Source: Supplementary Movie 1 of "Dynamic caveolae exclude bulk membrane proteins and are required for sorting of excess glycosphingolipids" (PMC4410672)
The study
Caveolae are small flask-shaped invaginations of the plasma membrane, with a coat containing caveolin and cavin proteins. The authors use genome editing to tag these proteins at their own genes in mouse NIH3T3 fibroblasts, so that they are made at endogenous levels, and study caveolar dynamics, membrane content and function.

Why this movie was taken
It is part of the basic live description of the doubly edited line, with no drug or added cargo mentioned. One living cell expresses caveolin-1-GFP and cavin-1-mCherry. Single panel, two-colour overlay: presumably GFP is green and mCherry red, so overlap looks yellow (the caption does not state the colours). Total internal reflection (TIR) illumination shows only a thin layer near the coverslip; objects can enter or leave view by moving in depth. One frame per second, 200 frames; elapsed time is printed top left (0 to 199 s). Playback is 15x real time. The caption gives the region as about 5 µm across; there is no scale bar.

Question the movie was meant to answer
How do structures carrying the two tagged proteins behave over time, and how do the two signals relate to each other?

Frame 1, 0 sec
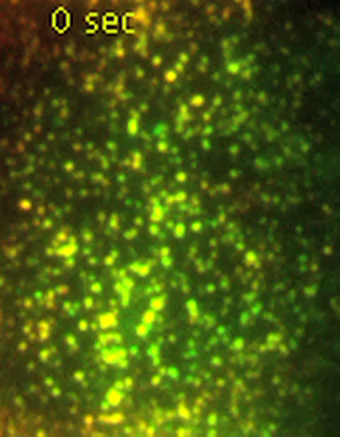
This is the coverslip-facing plasma membrane of a living fibroblast, dotted with caveolae. From other work, each caveola is a pit whose coat is a hollow sphere 50–80 nm wide [PMC5004899]. Caveolin-1 forms oligomers embedded in the inner leaflet of the cholesterol-rich membrane, while cavin-1 is recruited from the cytosol and, with other cavins, assembles the outer coat that helps hold the curve. Caveolae can stay put, cluster, flatten under tension or bud inward as vesicles. Because both proteins are tagged at their own genes, the movie can ask whether the coat stays whole as these structures move, or whether cavin-1 leaves caveolin-1 behind.

At the start, the membrane is densely populated, and over 95% of the brighter caveolin-1-GFP puncta also carry cavin-1-mCherry, against about 20% expected by chance, as assembled coats should. Many are small and round, possibly single caveolae blurred to the optical limit; the brighter, irregular or elongated patches are probably several caveolae packed together. A few spots are dominated by caveolin-1, which could mean caveolin-bearing membrane without a full coat, but background in the two channels varies across the field, so ratios are only a rough guide. On the stated 5 µm width, the smallest puncta would be about 0.1 µm across, finer than ordinary TIR can resolve; the field is probably about twice as wide, so distances are safer in punctum widths, each about 0.2 µm. One frame cannot separate anchored caveolae from passing vesicles; persistence and joint movement will.

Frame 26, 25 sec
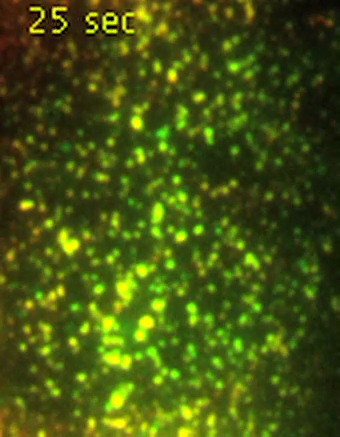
Most caveolae are holding their place, which suggests that they are restrained at the membrane rather than freely diffusing. Over 25 seconds, most puncta and nearly all the bright clusters can be followed with shifts of well under a punctum's width, and most keep both caveolin-1 and cavin-1. Passing vesicles would not linger like this, so these are probably surface caveolae held by the cortical actin or by their neighbours, as other work suggests.

A few coated structures do travel. Between 7 and 12 seconds, a punctum carrying both proteins runs toward and past a stationary bright body in the upper half, covering about seven punctum widths, and is then lost among its neighbours. Its neighbours do not move, so this is probably a coated carrier on its own track, although no filament is labelled.

The clusters themselves are being remodelled slowly. A loose group on the left tightens into a compact, two-lobed patch between about 12 and 21 seconds, while in the central chain of three, the middle member grows rounder and brighter and separates from the upper one. A nearby blocky cluster shrinks. The two proteins change together, so whole coated units are probably shifting, though movement in depth could also alter brightness. The caveolin-1-rich spot in the upper centre persists, so it is not a momentary fluctuation.

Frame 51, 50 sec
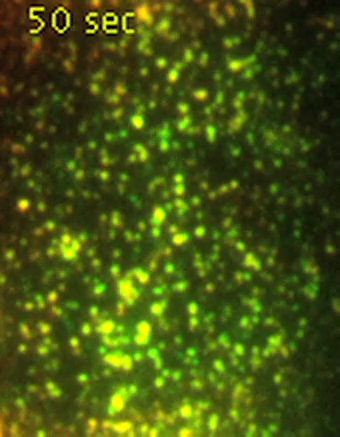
Caveolar clusters are loosening as well as tightening, which argues that they are assemblies of separate units rather than fused membrane. The two-lobed patch on the left, formed in the previous interval, stays compact until about 38 seconds, then opens between 42 and 50 into a rosette of small puncta. These still carry both caveolin-1 and cavin-1, so the group probably spreads out with its coats intact, although a change in depth or tilt could contribute.

Other clusters go the opposite way. In the lower centre, two neighbouring bodies draw into one elongated pair by about 38 seconds, and the round member above the large central cluster stretches into an arc reaching toward it by 50. These are short-range moves, perhaps driven by cortical actin or membrane tension, while most caveolae stay near their places. The caveolin-1-rich spot in the upper centre persists but is dimmer and more diffuse, which could mean dispersal or withdrawal from the illuminated layer.

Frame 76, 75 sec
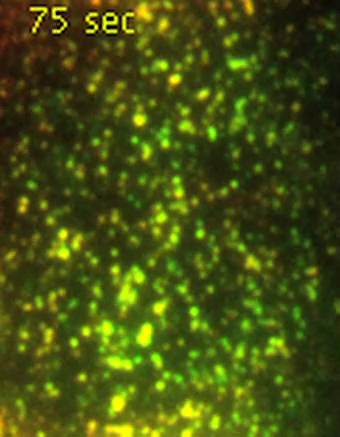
Clusters keep coming apart into smaller coated units, which strengthens the view that they are groups of distinct caveolae. The clearest case is the isolated bright punctum near the left edge: it stays a single round body past 62 seconds, stretches by about 67 to 71, and is two dimmer puncta by 75. Both daughters carry caveolin-1 and cavin-1, as expected if two or more packed caveolae moved apart with their coats on, although division of one larger body is not excluded.

The left rosette spreads further, and the large central cluster becomes looser and longer by about 62 seconds. The pair below it stays compact, so loosening is local rather than a membrane-wide response, such as a general rise in tension.

In the upper right, two elongated patches look more caveolin-1-dominated by 71 to 75 seconds. Partial cavin-1 loss is possible, but nearby puncta shift too, so mCherry bleaching or uneven illumination could explain it. The caveolin-1-rich spot is still present, arguing against its complete dispersal.

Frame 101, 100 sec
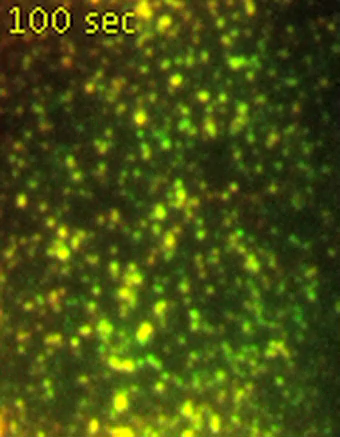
A caveolin-1-rich carrier runs through the imaged layer and is caught. It appears in the upper right at 93 seconds, travels about nine punctum widths in two seconds, and by 95 to 96 sits against a coated unit right of centre, where it stays through 100 with little cavin-1. Its speed, roughly 1 µm per second if puncta are diffraction-limited, suits motor-driven transport, and the abrupt stop suggests docking or tethering; fusion is not shown. In other cells, long-range caveolin-1 transport needs microtubules and a peripheral step needs actin [PMC3531403]; neither is labelled here.

Clustering is partly reversible. The isolated body near the left edge, two puncta at 75 seconds, draws closer by 84 to 90 but stays elongated, and is two-lobed again at 93 to 96, with both proteins in each part. This weakens the division reading and favours neighbouring caveolae confined to one patch of cortex.

In the centre, a string of puncta lines up into a thin streak by 83 seconds, then shortens into a compact body with a few spots beside it. The large cluster below loosens into smaller coated puncta, while the pair beneath it stays compact. The upper-right patch regains relative cavin-1 signal by 100 seconds, so irreversible mCherry bleaching alone cannot explain its earlier shift.

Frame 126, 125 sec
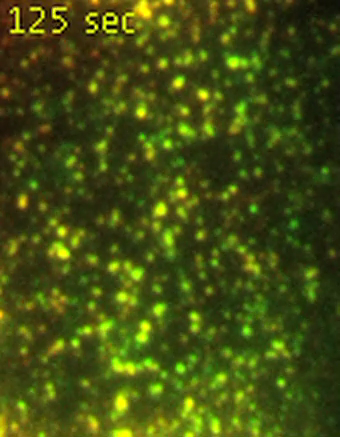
A coated unit runs along the membrane and is caught, so caveolin-1 and cavin-1 can travel together. A punctum emerges at the edge of a bright body low in the field at 105 seconds, covers about five punctum widths in two seconds and stops beside the lower chain at 107, where it remains through 125 with both proteins. During the run its cavin-1 signal lies just ahead of its caveolin-1 signal, as expected if the two colours are exposed one after the other; a small dip in relative cavin-1 after it stops is not clear evidence of coat loss. At about three widths per second, motor transport is likely, but no filament is labelled and fusion is not shown.

The caveolin-1-rich punctum right of centre leaves its docking place more slowly. It is nearly still until about 110 seconds, hops at 111 to 114 and again by 120, and ends about four widths away, with relative cavin-1 less than half that of its neighbours. That ratio held while it was still, so exposure lag cannot explain it. A second caveolin-1-rich punctum, farther toward the right edge, sharpens out of a diffuse haze between 121 and 125 seconds, as expected for arrival from depth.

The compact pair below the central cluster resolves into two touching puncta by 112 seconds, both carrying both proteins. Most other caveolae stay near their places.

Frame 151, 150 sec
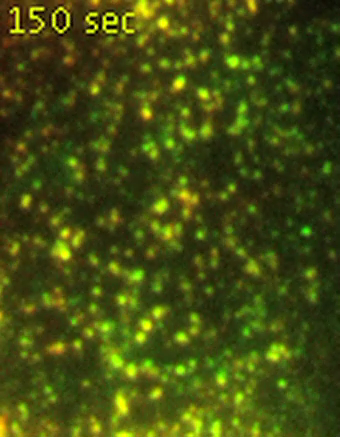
A second coated unit travels the same way as the last and is caught again, which suggests a shared track and local capture sites. At 126 seconds a punctum leaves the bright body low in the field; that body loses most of its brightest cavin-1 signal at the same moment. The unit moves about three punctum widths per second, reaches the side of the earlier arrival by 128, creeps past it until 131, speeds up and stops at 133, about nine widths from its start. It stays there through 150 with both proteins, and again cavin-1 leads caveolin-1 in the direction of travel at 126 and 132, so the coat goes with the membrane. A vesicle carried by a motor fits best; its budding or fusion is not shown.

Two caveolin-1-rich puncta now sit on the right. The earlier one keeps creeping outward until 142 seconds, then jumps back more than two widths in one second, so its motion is not one-way. The one nearer the edge brightens by about 140 and shifts about two widths by 150, perhaps settling closer to the coverslip. Both keep little cavin-1.

The touching pair above the lower chain moves slightly apart, both members still coated, while a loose group at lower right draws together. Most caveolae stay put.

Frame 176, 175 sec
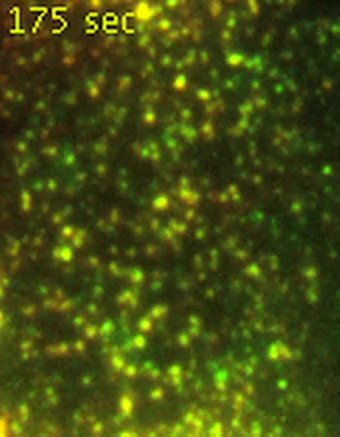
Caveolar membrane is leaving, arriving and travelling through the imaged layer while most coated caveolae stay in place. The caveolin-1-rich punctum nearest the right edge stays bright to 168 seconds, dims by 170 and is gone by 175. Neighbours of both compositions, including the other caveolin-1-rich punctum nearby, persist, so a general focus change or bleaching is unlikely. It probably moved inward as a carrier, though flattening and dispersal of its caveolin-1 would look similar.

Two fast runs cross the membrane. At lower left, a punctum that had come into view by 158 seconds leaves at 160 and covers about 17 punctum widths by 164, with cavin-1 leading caveolin-1 along its path, then disappears. Right of centre, another travels about eight widths between 167 and 172 and stops beside a coated pair, where it stays with both proteins. These suggest motor-driven coated carriers, one lost from the layer and one captured; neither fusion nor scission is shown.

At lower centre, a caveolin-1-rich lobe grows on a coated unit from about 150 seconds and sits directly beside it by 158, the neighbour keeping its cavin-1. It may have joined from the side or separated from the unit, so simple cavin-1 loss is the weaker reading. The isolated pair near the left edge stretches again from 162 seconds, as loosely tethered caveolae would.

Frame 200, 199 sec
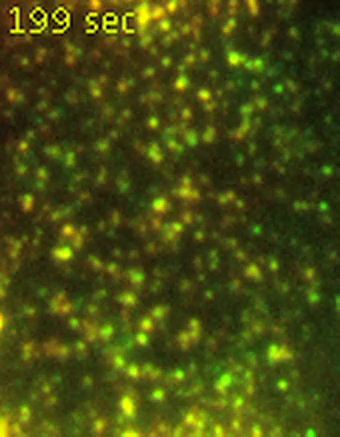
Most coated caveolae hold their places to the end, while a small caveolin-1-rich structure shifts and is held again. Near the right edge, such a punctum is visible by 182 seconds just below a similar stationary one. It moves about two punctum widths farther down between 187 and 190, brightens, then stays there through 199 with relative cavin-1 about half that of its neighbours. A carrier descending to the membrane and being captured would fit, as would poorly coated membrane sliding within the surface; fusion is not shown.

The coated unit that ran into the lower centre and stopped at 133 seconds is now fading: it loses about half its earlier caveolin-1 brightness and broadens, with relatively more cavin-1 signal by 199, and forms an irregular group with the pair above it. Withdrawal from the layer or regrouping would explain this, though unequal changes in the two proteins are possible. Capture is therefore not necessarily permanent. The left-edge pair draws partly together again by 195 to 199.

Over 200 seconds, caveolin-1 and cavin-1 mostly persist and move together, including in fast runs, as expected for coats that stay on. Both composition classes contain movers, so a low cavin-1 level does not by itself mark the mobile fraction. Small colour shifts do occur, but the movie cannot establish cavin-1 exchange or scission.

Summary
Caveolae are membrane pits built from caveolin-1 oligomers and held curved by a cavin coat; other work suggests that cortical actin helps restrain them. Here the basal membrane of one fibroblast stays dotted with puncta, most carrying both proteins from 0 to 199 seconds. Most hold their places or creep, typically by about half a punctum width in 50 seconds, as expected for surface caveolae under restraint; TIR work on other cells also finds slow drift with occasional directed leaps [PMC9929934].

Clusters are remodelled locally. The left group compacts by 21 seconds and opens into a rosette by 50. The left-edge body is round at about 62 seconds, two puncta by 75, closer but still elongated by 84–90, stretched again from 162 and partly closed by 199. The large cluster bright at 50 is split into smaller coated groups by 150. These behaviours fit separate, loosely tethered caveolae.

A minority runs fast and is often caught. Coated units run at 7–12, 105–107, 126–133, 160–164 and 167–172 seconds, at about two to five punctum widths per second. A caveolin-1-rich carrier runs in and docks at 93–95, then hops at 111–121. A different caveolin-1-rich punctum appears at 121–125 and is gone by 175. Punctum signal falls by about a quarter in both channels, which bleaching could explain.

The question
Largely answered for behaviour. Most structures carry both proteins, over 95% of the brighter caveolin-1 puncta at every time sampled, and persist for tens of seconds to minutes with limited movement. Both signals stay together when clusters rearrange (12–50, 71–96 seconds) and when units run and stop (105–107, 126–133, 167–172), so caveolin-1 and cavin-1 mostly behave as one coated unit, at rest and in motion. In fast movers cavin-1 lies slightly ahead of caveolin-1, which sequential exposure explains. The association is not absolute: a few puncta, most clearly on the right from 95 seconds on, keep less than half the usual relative cavin-1 even while still.

The overlay cannot give exact protein ratios, because background varies. Nor can it show whether cavin-1 exchanges, or whether appearance and loss mean fusion, scission, flattening or movement in depth. Distances are uncertain too: the stated 5 µm width would make puncta finer than TIR can resolve.

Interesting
First, coated units leave the same bright body at 105 and 126 seconds, take nearly the same route and stop along it. The runs are clear; a shared cytoskeletal track and capture sites are a guess. Labelled microtubules and actin, with nocodazole or latrunculin, would test it.

Second, caveolin-1-rich puncta are a handful, but they stand out more on the right late in the movie. They could be carriers or poorly coated membrane; other work shows that flattening under tension releases cavins [PMC3903133]. Differential mCherry bleaching is a weak explanation, since the overall ratio falls only about 6%. Swapping the tags and adding a surface-accessibility assay would test this.

Third, the left-edge body repeatedly stretches and partly closes, suggesting a tether or a shared cortical corral. The motion is clear, the cause is a guess. Super-resolution imaging with labelled actin, or acute actin or EHD2 disruption, would test it.

Fourth, neighbouring puncta creep together by one to two widths over the movie, rightward left of centre and downward lower in the field. Differing directions argue against simple stage drift; cortical or membrane flow is possible, with moderate to low confidence.

